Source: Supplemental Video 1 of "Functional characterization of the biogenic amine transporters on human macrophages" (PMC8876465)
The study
The authors take monocytes from human donor blood, let them differentiate into macrophages in culture for 6–7 days, and study whether the norepinephrine and dopamine transporters (NET and DAT) are present and active on these cells, and whether they affect immune functions.

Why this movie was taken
It belongs to the live-cell uptake assay. Cultured macrophages are perfused with IDT307, a substrate of DAT and NET that becomes fluorescent once inside a cell (green here). The assay was run in four conditions: no blockers, nomifensine (to isolate NET), desipramine (to isolate DAT), or all blockers together; every condition except the first also contained the serotonin transporter inhibitor fluoxetine. The movie is one unlabelled panel and its caption does not say which condition is shown, so the condition is unsure. The paper's still images of this assay were taken at 40×. No clock is printed; the frame interval and the length of the white scale bar are not given.

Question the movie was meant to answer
Does the IDT307 signal in the macrophages change over time, and if so how, where and in which cells?

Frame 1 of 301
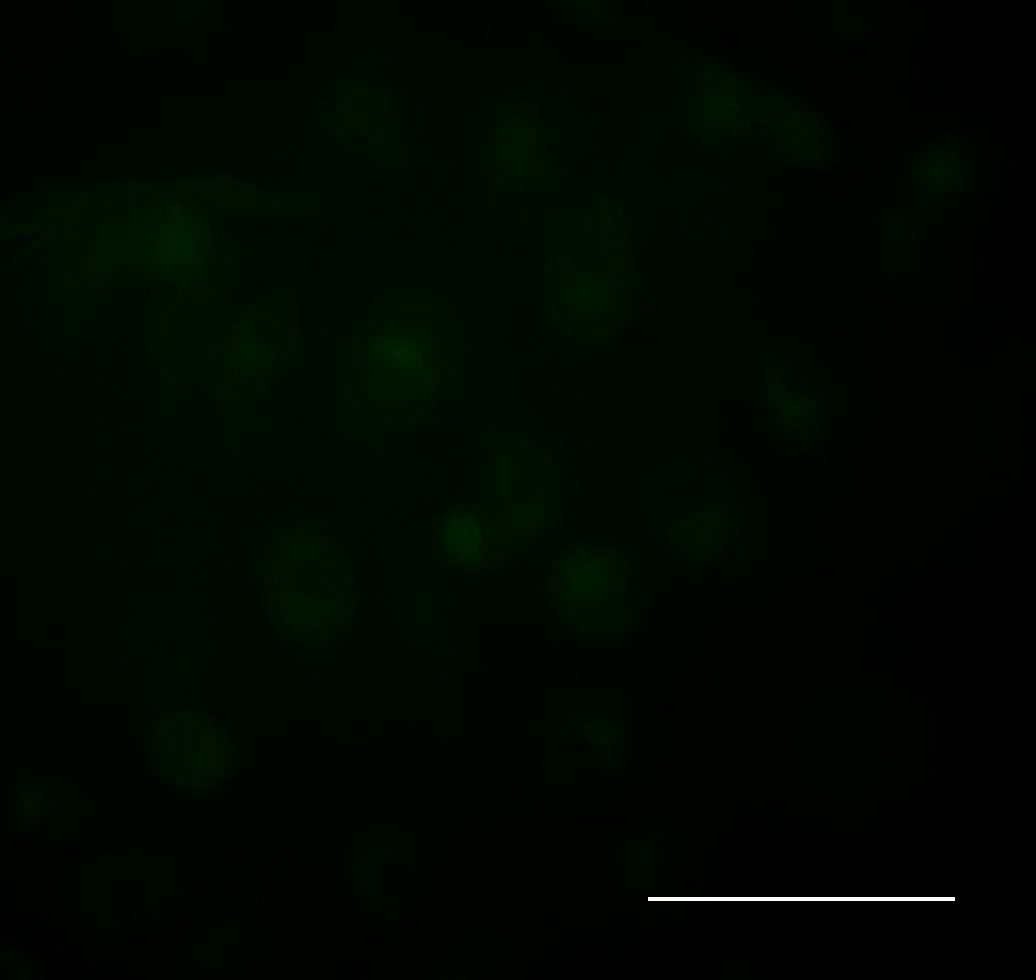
Monocyte-derived human macrophages are being tested for something better known from neurons: pulling monoamines out of the surrounding fluid. In neurons, NET and DAT carry norepinephrine or dopamine inward by coupling each molecule to sodium running down its gradient, with chloride co-transported, so uptake depends on the Na⁺/K⁺-ATPase and membrane voltage. IDT307 takes the place of the natural substrate. It is a cation related to MPP⁺, nearly dark in solution and fluorescent once it binds structures inside the cell; in other cells these include mitochondria and nucleic acids. A rising signal would therefore report net entry and binding, though other organic cation carriers could contribute, and the blocker condition here is unknown.

At this point the macrophages hold very little signal. About twenty are just visible, most of them rounded or oval and a few drawn out, as expected for a mixed adherent culture. The faint glow is strongest in the thicker central part of many cells and already differs between neighbours. It is probably autofluorescence from flavins, NADH-related metabolites or lysosomal material, but a little early IDT307 uptake cannot be excluded, because the frame does not show when perfusion began. This is the baseline for judging later change.

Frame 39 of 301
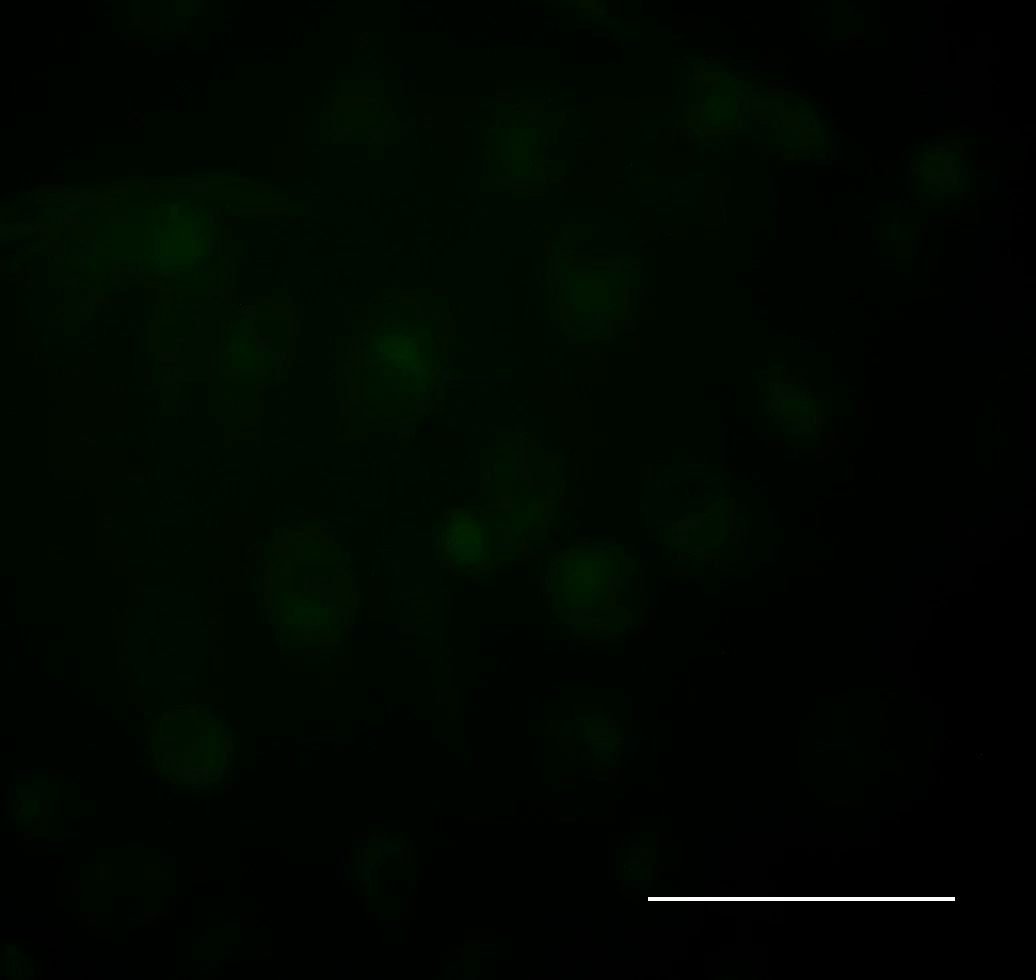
The macrophages have not visibly gained IDT307 signal over these 38 frames. Each cell keeps about the same weak central glow, the brighter and dimmer neighbours keep their ranking, and the small shifts in faint cell margins are no larger than the flicker between frames.

This steadiness makes the autofluorescence reading from the first note somewhat more likely: a cell that was importing the substrate and binding it inside should brighten progressively. It says nothing yet about whether NET or DAT works here. The dye may not have reached the cells, entry may still be below detection, or blockers may be holding the carriers shut; without the perfusion time or condition, these cannot be separated.

The cells also stay in place with no obvious rounding or retraction, so they remain attached, and a later rise could be followed cell by cell against this flat baseline.

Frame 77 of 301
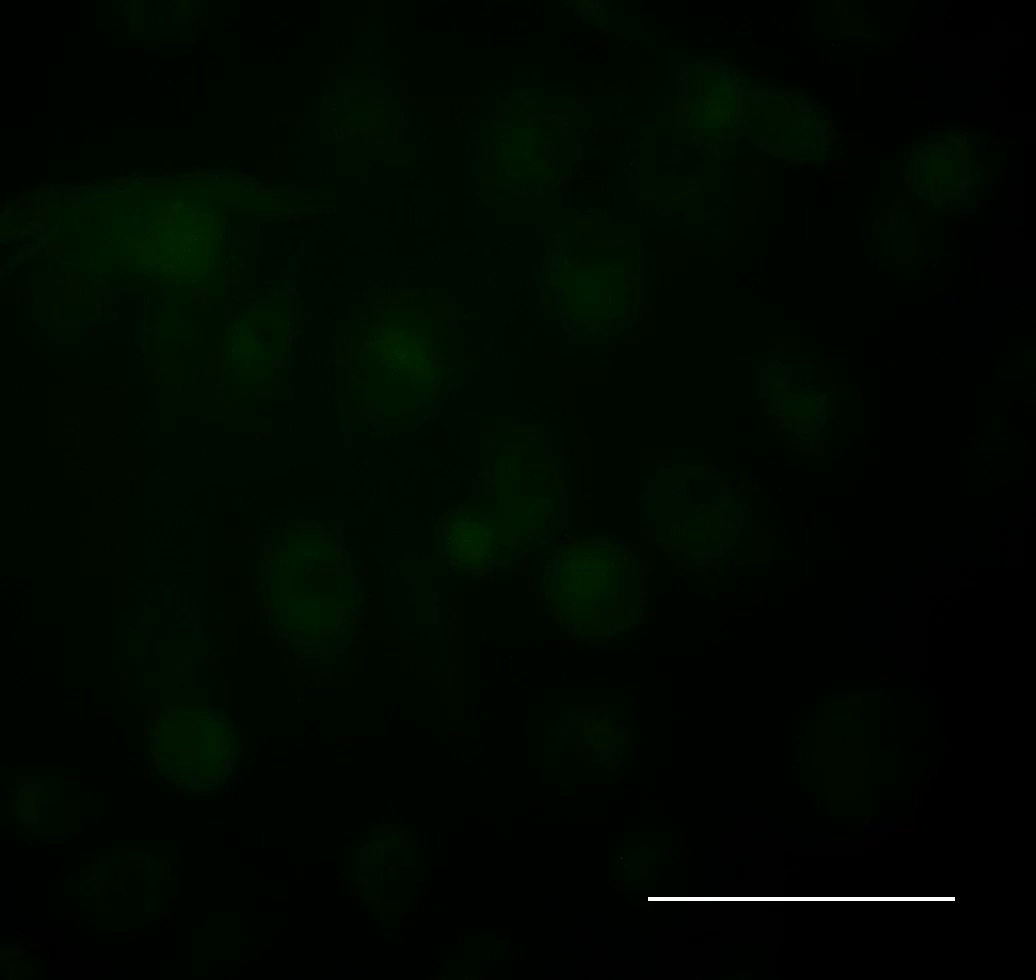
The macrophages are probably beginning to take up IDT307: a weak, gradual gain starts at about frame 50, almost together in most cells, and continues to the end of this interval. The new signal fills the cell body instead of intensifying the old central glow. The large spread cell gains about a quarter and the elongated cell of the touching pair about a fifth, while a broad, previously almost invisible cell near the scale bar now shows its outline. In the oval cell next to the small tapered one, the surrounding cytoplasm gains while the bright centre stays nearly flat. The oval cell on the other side of the pair's compact member, between it and the small round cell, already had a darker middle and now shows it a little more clearly, probably cytoplasm around the nucleus, as expected if the dye first binds mitochondria or other cytoplasmic sites.

The gain is uneven. The small, compact cell that was the brightest at baseline does not change, so its glow was probably mostly autofluorescence. The shared start suggests that dye has just reached the cells, while unequal gains may reflect carrier number, membrane voltage or thickness. A slight focus shift could also spread the glow, so a continued rise is needed to confirm uptake, and the carrier responsible remains unknown.

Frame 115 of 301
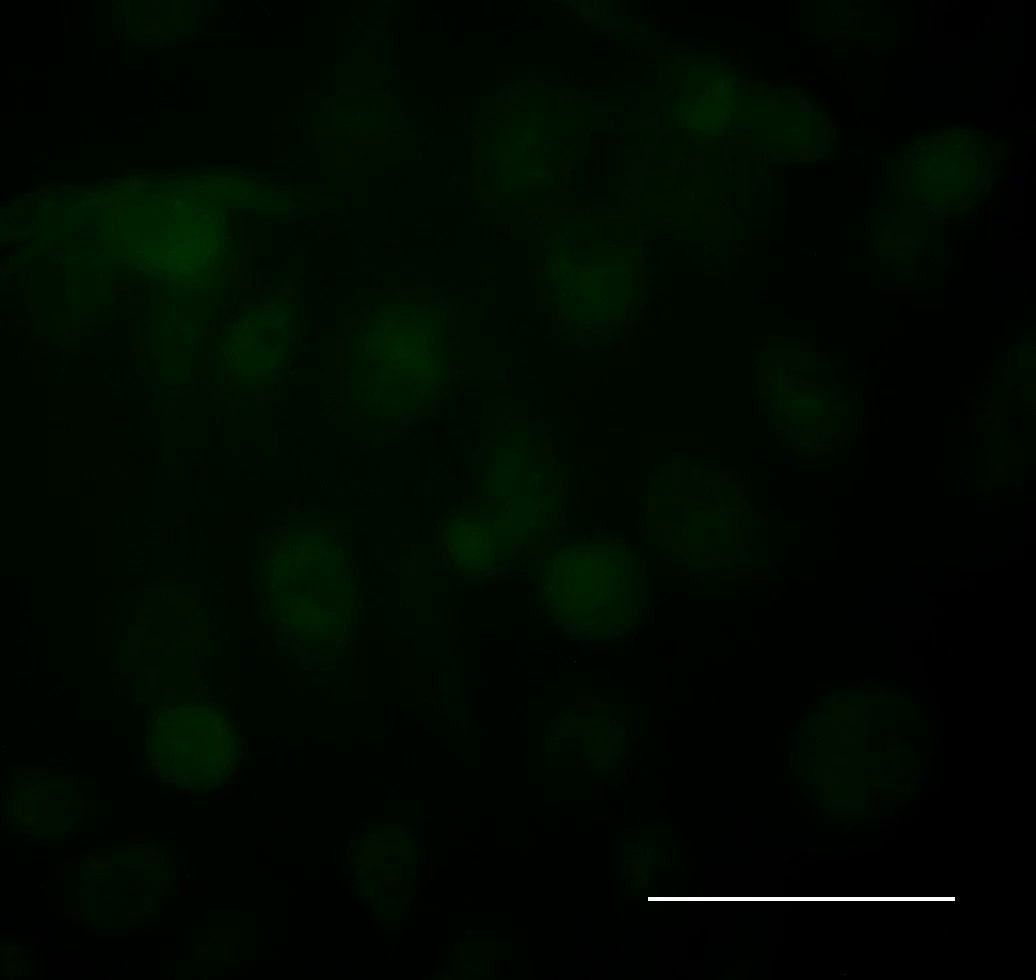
The macrophages are still accumulating IDT307. The rise is slow and steady for most of this interval, then begins to turn upward at about frame 110, so entry and binding continue to outpace loss and are starting to speed up. The continued rise makes real uptake more likely than the focus shift raised earlier. The broad cell above the scale bar, barely outlined before, is now a filled disc, and another cell at the edge of the field emerges from the background. The large spread cell brightens in its body and along its flattened extensions, so dye reaches cytoplasm well away from the nucleus.

The small compact cell of the central pair stays nearly flat while neighbours gain, and the cell-free areas do not brighten, which argues against a general increase in illumination or glowing dye in the bath. In the oval cell next to the small tapered one, the outer cytoplasm gains about a fifth while the old central glow gains far less, so the new signal has a different location from the baseline glow. The other oval cell keeps a slightly darker middle, though the contrast is fading. Both fit cytoplasmic binding, perhaps to mitochondria, where the inside-negative potential would draw in a cation. Signal remains low, and NET, DAT and other cation carriers still cannot be distinguished.

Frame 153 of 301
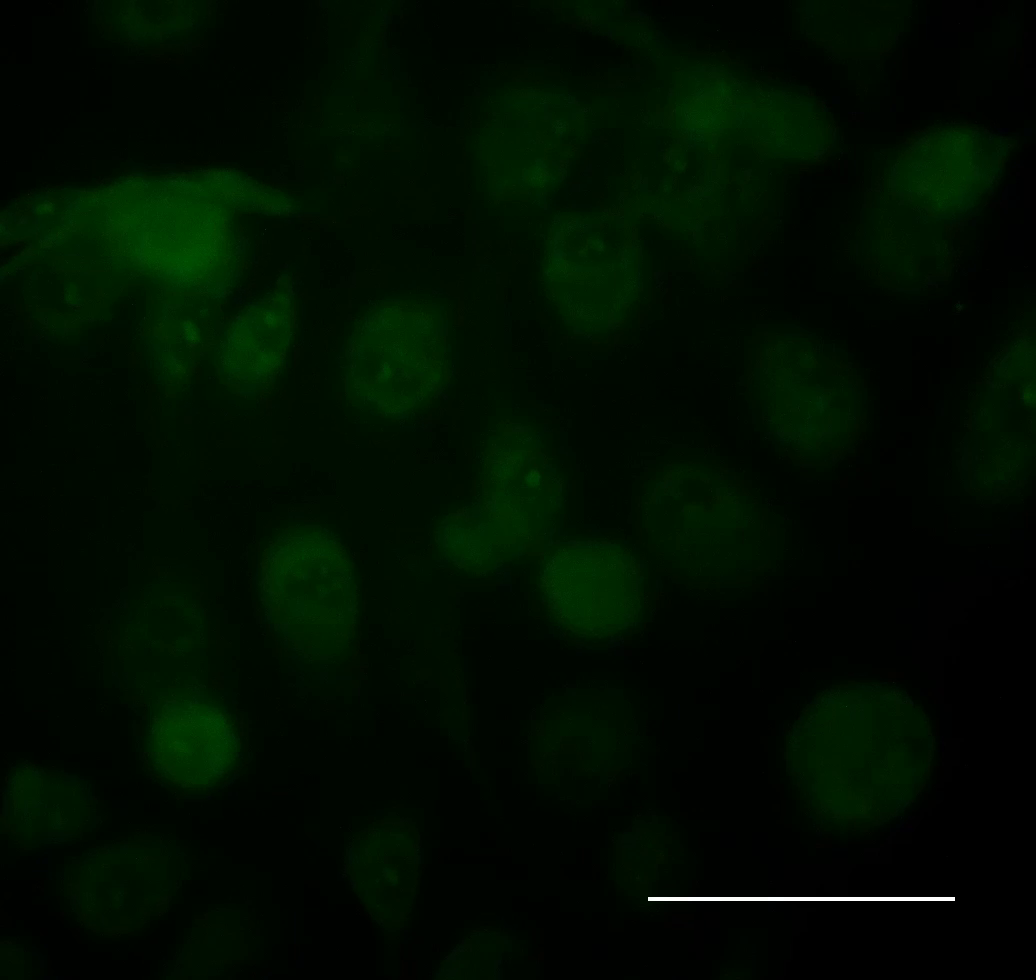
The macrophages are taking up IDT307 much faster, and the dye is now collecting at discrete sites inside them. Signal climbs in almost every cell, with the main bend at about frames 110–125 and a slope about five times the earlier one by frame 130. In cells expressing DAT or NET, such a linear slope is a usable measure of the uptake rate, which depends on dye concentration (PMC8192120). Because so many cells speed up together, the likeliest cause is shared, probably more dye reaching them in the perfusate, although a coordinated change in transport cannot be excluded. The large spread cell remains among the brightest, and the broad disc above the scale bar fills almost evenly.

From about frame 134–140, one to a few bright spots become clear in many cells, best seen in the small tapered cell below the spread cell and its neighbour. In several cells the spots sit within a darker central area that looks like the nucleus, so they are probably nucleoli; dimethylamino-MPP⁺, the same cation, is known to accumulate in nucleoli as well as mitochondria (PMC6107127). Lysosomes or clustered mitochondria remain possible without a marker. Sharper cell margins suggest focus also improved, which may exaggerate the spots but would not explain the overall gain.

The compact cell of the central pair is now about a third brighter, so it too takes up dye, weakening my reading that its signal is mostly autofluorescence. There is no plateau, and the carrier remains unidentified.

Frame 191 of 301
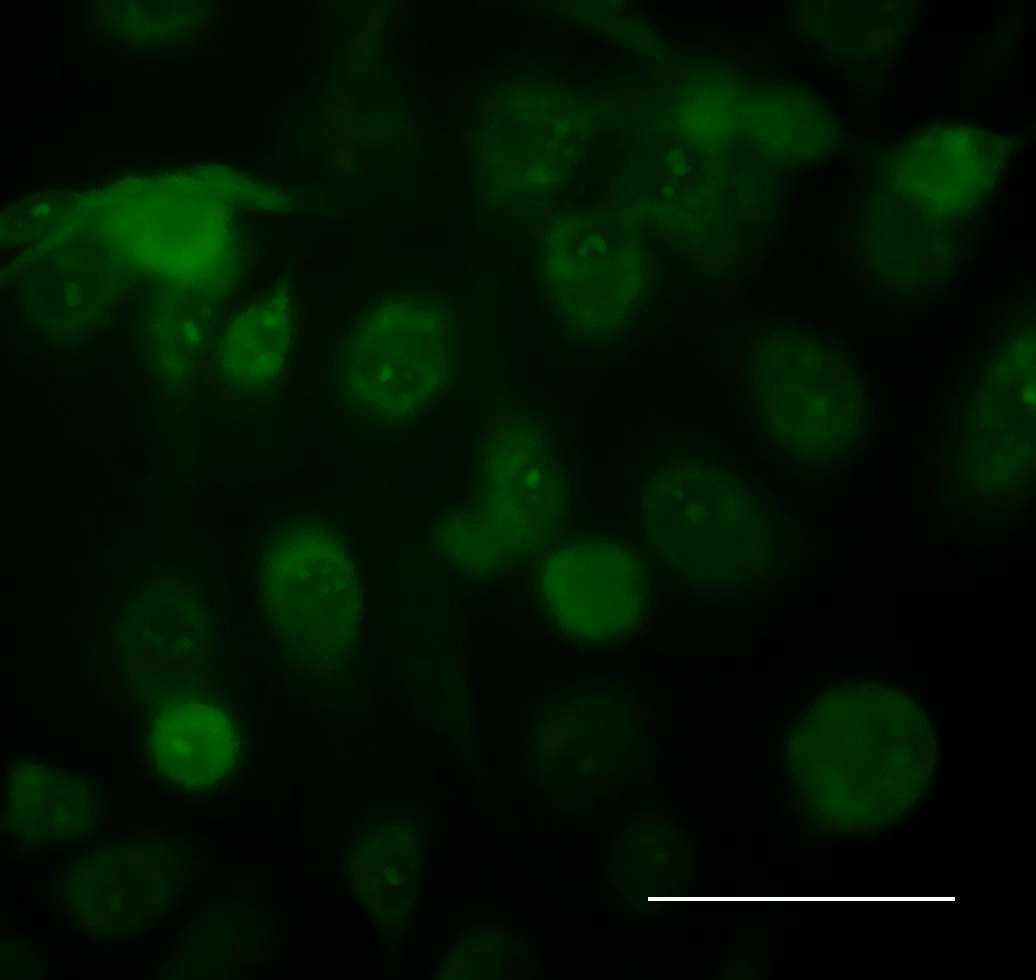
The macrophages keep importing IDT307, and more of it is binding inside the nucleus. Nearly every cell brightens gradually through this interval, without a plateau, so entry and binding still exceed loss. The large spread cell and the small round cells remain among the brightest, so the differences between neighbours persist.

The bright spots strengthen and appear in more cells, including the broad oval cell right of the central pair and the faint cell above the bright round one. They keep their positions and irregular shapes, usually one to a few within a darker nuclear area. This stability favours RNA-rich nucleoli over lysosomes or mitochondria, which would probably shift. If so, some dye escapes mitochondrial capture, diffuses through nuclear pores and binds RNA, keeping free dye low and favouring further net entry.

The smoothly filled disc and compact round cells show few clear spots, perhaps because their thicker bodies blur them. The carrier and blocker condition remain unknown.

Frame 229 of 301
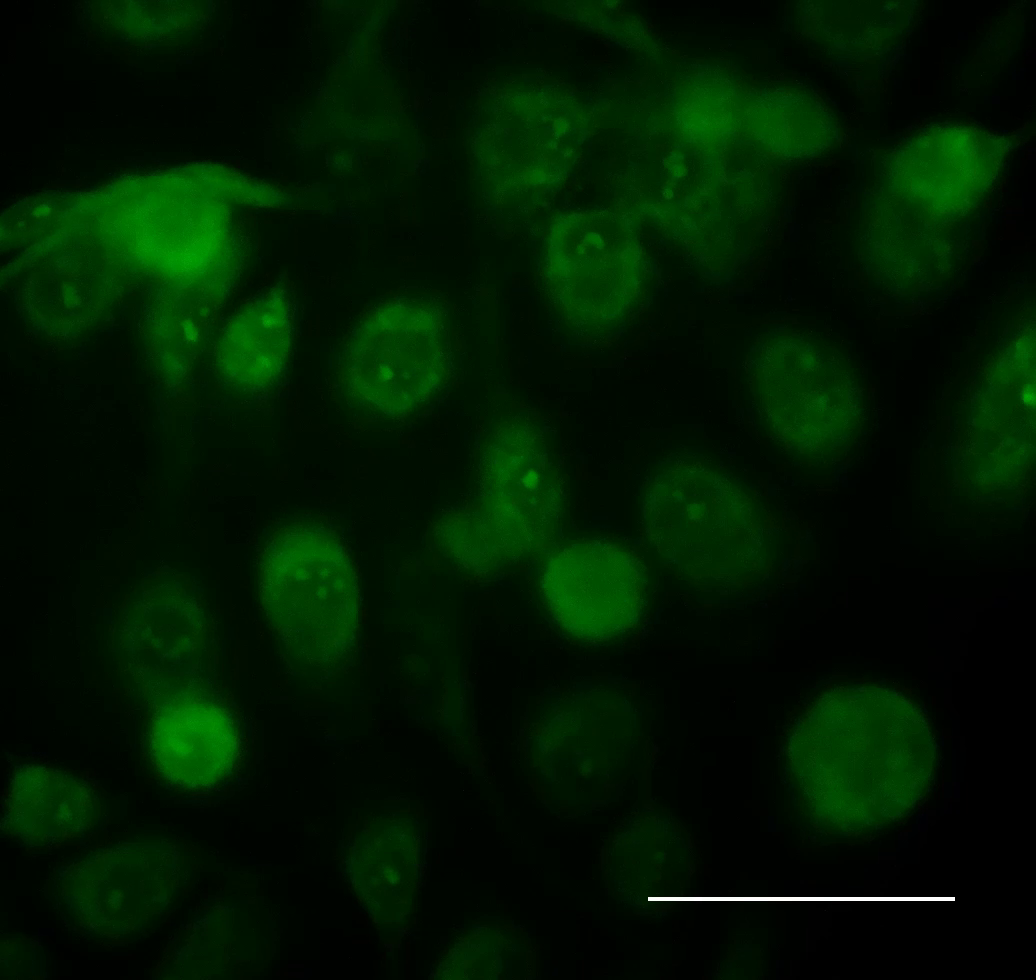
The macrophages are still loading IDT307 at about their highest rate so far, and the cytoplasm now gains clearly alongside the nuclear spots. Nearly all cells brighten together, with no plateau, so binding sites are not visibly full and the driving force for entry probably persists.

In the oval cell next to the small tapered one, a brighter, uneven cytoplasmic rim now surrounds a distinctly darker nucleus, while its spots stay in place. At baseline this cell was brightest in the middle, so dye has filled the outer cytoplasm more than the centre. This pattern fits a large cytoplasmic pool, probably mitochondria and perhaps ribosomal RNA, with a smaller nucleolar one. The bright patches already present in the small tapered cell persist as the rest of the cell fills around them; some may be cytoplasmic. Slightly sharper focus may add to this contrast.

Thin, spindle-shaped cells that were barely visible also emerge, so uptake is not confined to rounded cells. They remain dim, perhaps because little cytoplasm lies in the light path, so brightness alone cannot rank carrier activity. Cells remain attached without obvious swelling or blebbing, which argues against gross membrane failure as the entry route, but not against NET, DAT or other cation carriers.

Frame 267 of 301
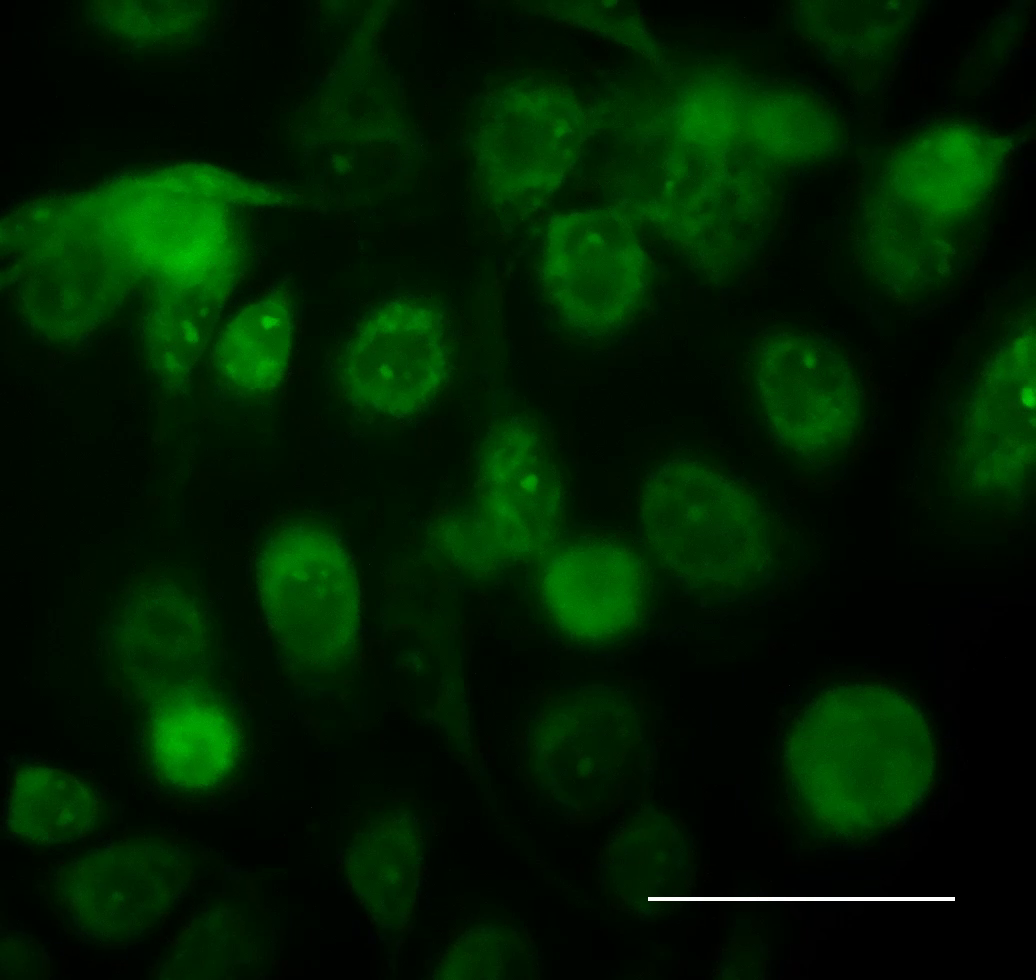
The macrophages keep loading IDT307 at nearly the same rate: almost every cell gains another 16–26% between frames 229 and 267, including the bright round cells and the smooth disc, each up about a fifth. The slope is only slightly below its highest value, so entry still clearly exceeds loss. The brightest cells gain most in absolute terms, so there is no sign that they have filled their binding sites.

At about frames 261–264, the rise pauses for a few frames and the cytoplasm of several cells abruptly looks granular. The oval cell next to the small tapered one has a coarse, beaded rim around its darker nucleus, and a flattened cell in the upper cluster shows dark gaps between stained material. Mitochondria probably make much of this texture, and the gaps may be vacuoles that hold little dye.

At the same moment nuclear spots fade in some cells, such as the broad oval cell and the faint cell above the bright round one, and sharpen in others. A focus shift has therefore exposed a different depth, rather than the dye having left nucleoli for the cytoplasm, and the pause is probably part of the same shift. That also means spot brightness here cannot measure binding. The carrier remains unidentified.

